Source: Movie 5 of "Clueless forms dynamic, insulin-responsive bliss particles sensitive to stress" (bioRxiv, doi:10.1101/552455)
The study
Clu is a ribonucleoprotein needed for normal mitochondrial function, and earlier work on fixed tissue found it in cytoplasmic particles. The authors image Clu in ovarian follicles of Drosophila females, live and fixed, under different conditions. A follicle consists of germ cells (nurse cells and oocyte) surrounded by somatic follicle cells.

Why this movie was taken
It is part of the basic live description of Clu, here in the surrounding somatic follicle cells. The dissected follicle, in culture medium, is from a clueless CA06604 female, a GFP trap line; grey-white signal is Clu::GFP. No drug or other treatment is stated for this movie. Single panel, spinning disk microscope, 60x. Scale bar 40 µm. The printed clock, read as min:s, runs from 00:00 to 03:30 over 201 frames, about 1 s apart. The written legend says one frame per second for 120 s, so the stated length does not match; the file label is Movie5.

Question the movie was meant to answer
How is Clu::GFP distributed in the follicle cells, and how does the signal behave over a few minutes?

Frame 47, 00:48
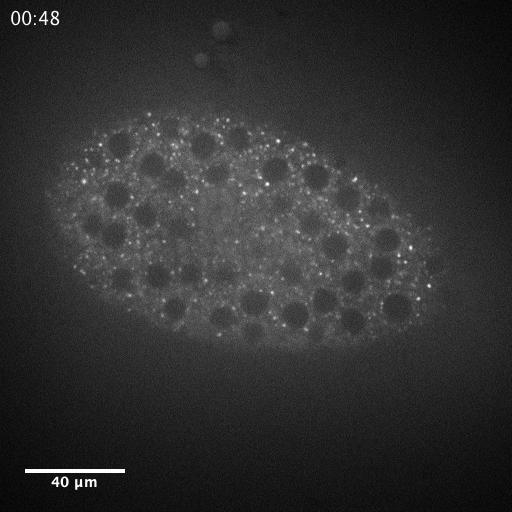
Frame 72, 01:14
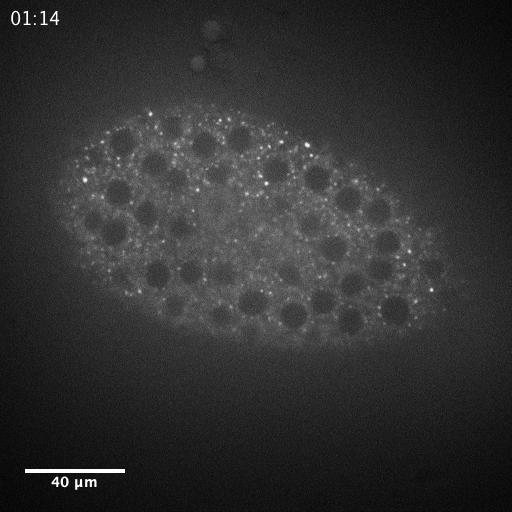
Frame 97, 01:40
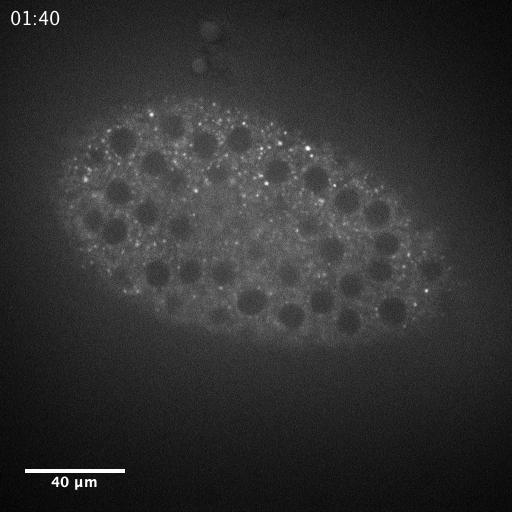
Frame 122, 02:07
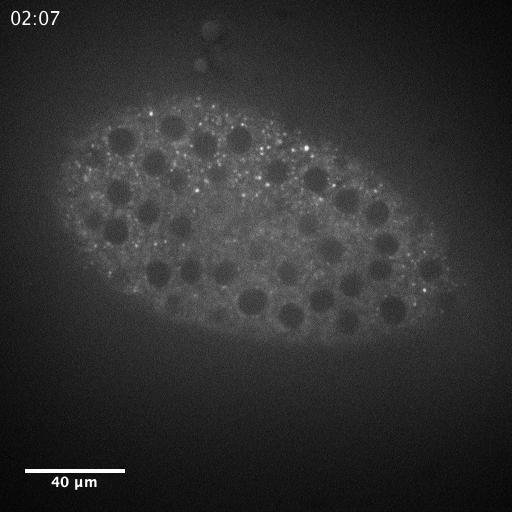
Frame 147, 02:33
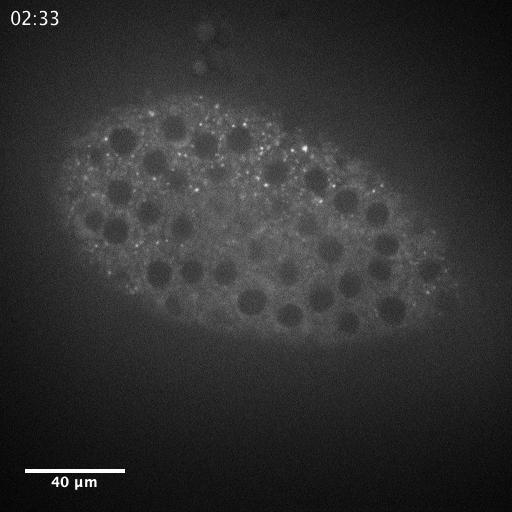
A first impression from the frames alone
Clu particles disappear in place from part of an untreated epithelium within about two minutes. Seen: distinct Clu particles dim and vanish gradually around nuclei that mostly stay sharp, while the diffuse Clu stays nearly level and the opposite flank keeps most of its particles. When the follicle tilts partly back by frame 197, toward its arrangement near frame 72, the particles do not return. Uniform bleaching fits poorly, because the haze and the spared particles should have dimmed as well. Known: stress or lack of insulin can disperse Clu particles in germ cells. Inference: somatic particles may dissolve quickly under culture, dissection or light stress, which would make them fast-reversible assemblies. A particle-bearing layer that is not at nuclear depth could still have left the section.

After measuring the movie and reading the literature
Clu particles vanish from part of one follicle
In one fruit fly egg follicle filmed with no stated treatment, Clu protein clumps disappeared within about two minutes from around 9 of 13 nuclei measured on one side while a matched region opposite kept most of them; they probably dissolved in place, but the depth control and the cause are untested.

The decisive test cannot be run: there is no z-stack, so departure of particles from the optical section is not excluded. The trigger is untested too.

What is seen, in one follicle: follicle cells hold many Clu::GFP particles at the start, and from about frame 60 most of one side loses them. Between frames 47 and 199 a lower region falls from 97 particles to 11 and a matched upper region from 97 to 87. Around nuclei, 9 of 13 measured on the lower side drop from 8-12 particles to 0-1; the other 4, at the left end, keep 5-12. The loss is graded: upper-right cells also clear.

The depth rival is serious, because the follicle rolls in frames 30-46 and then creeps. Two nuclei show that counts do depend on depth: one gains particles (5 to 16) as it comes into focus, another loses them (15 to 2) as it leaves. Against depth as the main cause, all 9 clearing nuclei keep their contrast within 5 grey levels; three lower strips, cutting a curved layer at different levels, lose 68-80%; and the nuclear pattern changes equally on both sides while the losses differ. Lost particles move little (median 2.8 px) and fade over a median 19 frames. Their surround rises by under one grey level, too little to decide, and only 49 of 118 bright lower particles meet the strict rule for loss. Bleaching alone fits poorly: lower haze falls about 2%. I put in-place loss at 0.8.

Two of the first reader's arguments fail. The follicle does not return to its frame-72 position, and level haze says nothing about release, since particles are 3.5% of the flank's light.

Clu particles are known to need insulin and to disperse under stress. The source paper shows this in follicle cells after starvation, in fixed tissue, and live in germ cells with peroxide over 5-10 minutes. The nearest paper I opened reports loss in germ cells between 10 and 30 minutes without insulin; another reports return to diffuse Clu within minutes of re-fasting. What remains new is a faster, somatic, regionally uneven loss with no stated treatment. Light, missing insulin, handling or oxygen could be responsible: Methods allow media with or without insulin and do not say which was used here. Matched-length germ-cell movies keep most particles, though Movie 1 loses a quarter, and they do not test follicle cells.

The paper says only that these particles move little; Fig. 1D shows, by eye, this follicle before most of the loss. Z-stacks at low and high light, with and without insulin, would settle it.

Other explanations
(a) Particles left the optical section while nuclei stayed cut (about 0.17). For: roll in frames 30-46, later creep, edge nuclei fading, the two depth-sensitive nuclei above. Against: stable contrast in 9 of 9 clearing nuclei, loss in all lower strips, equal pattern change with unequal loss. Through the roll (frame 5 -> 46) counts in clearing cells were steady in some (12->12, 12->13, 10->10), lower in others (17->11, 14->11), higher in one (5->15). Not excluded.
(b) Photobleaching alone (<0.03). For: kept particles dim to 0.87 or less. Against: lower-flank haze about -2%, strong regional difference; illumination profile not measured.
(c) Detection artefact (<0.02): background noise sd about 1 against threshold 8; no jump in frame differences after the roll.
(d) Transport or fusion (<0.02): median 2.8 px movement; no accumulation seen by eye.
(e) Cause within the dissolution reading: light, missing insulin, handling, oxygen. Not separable. Movies 1 and 4 keep most germ-cell particles, but Movie 1 loses a quarter, and follicle cells are not tested.

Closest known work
Nearest: PMC12136168 (passages read). Clu::GFP explants without insulin keep nurse-cell particles at 10 min (85% of nurse cells) and lose them by 30 min (42%). Same: explant loses Clu particles without an added drug. Differs: germ cells, known lack of insulin, tens of minutes, no regional pattern in the passages read.
PMC12262889 (passages read): GFP-Clu diffuse in nurse and follicle cells after fasting; on re-fasting it turns diffuse 'within minutes'; hexanediol dissolves foci in live egg chambers, unlike vehicle controls over 15 min. Same: fast, reversible assemblies. Differs: treatment-driven; controls stay.
PMC9434235 (passages read): imaging conditions alone make worm germ-granule proteins decondense. Differs: organism, granule, 60-90 min.
PMC7196838 and PMC11370489: search abstracts only, not opened.
LEFT AS NEW: a somatic, regionally uneven loss within about two minutes in one follicle with no stated treatment.

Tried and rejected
Travelling front: weak; a particle-level trend exists (rho -0.34, p 0.004) but the cell-level one does not reach significance, so not claimed. Brighter particles lasting longer (rho 0.63 lower, 0.42 upper): biased by the fixed cut-off. 'Tilts back by frame 197': refuted. Nuclear radius as depth control: too noisy. Follicle-cell counts in Movie 7 by intensity band (55->39): inconclusive mask. Whole-movie registration before about frame 38: failed on the roll; replaced by tracking nuclei, whose early positions are unreliable for upper cells. Literature searches on follicle-cell waves and light-induced condensate loss: no match among the hits shown.

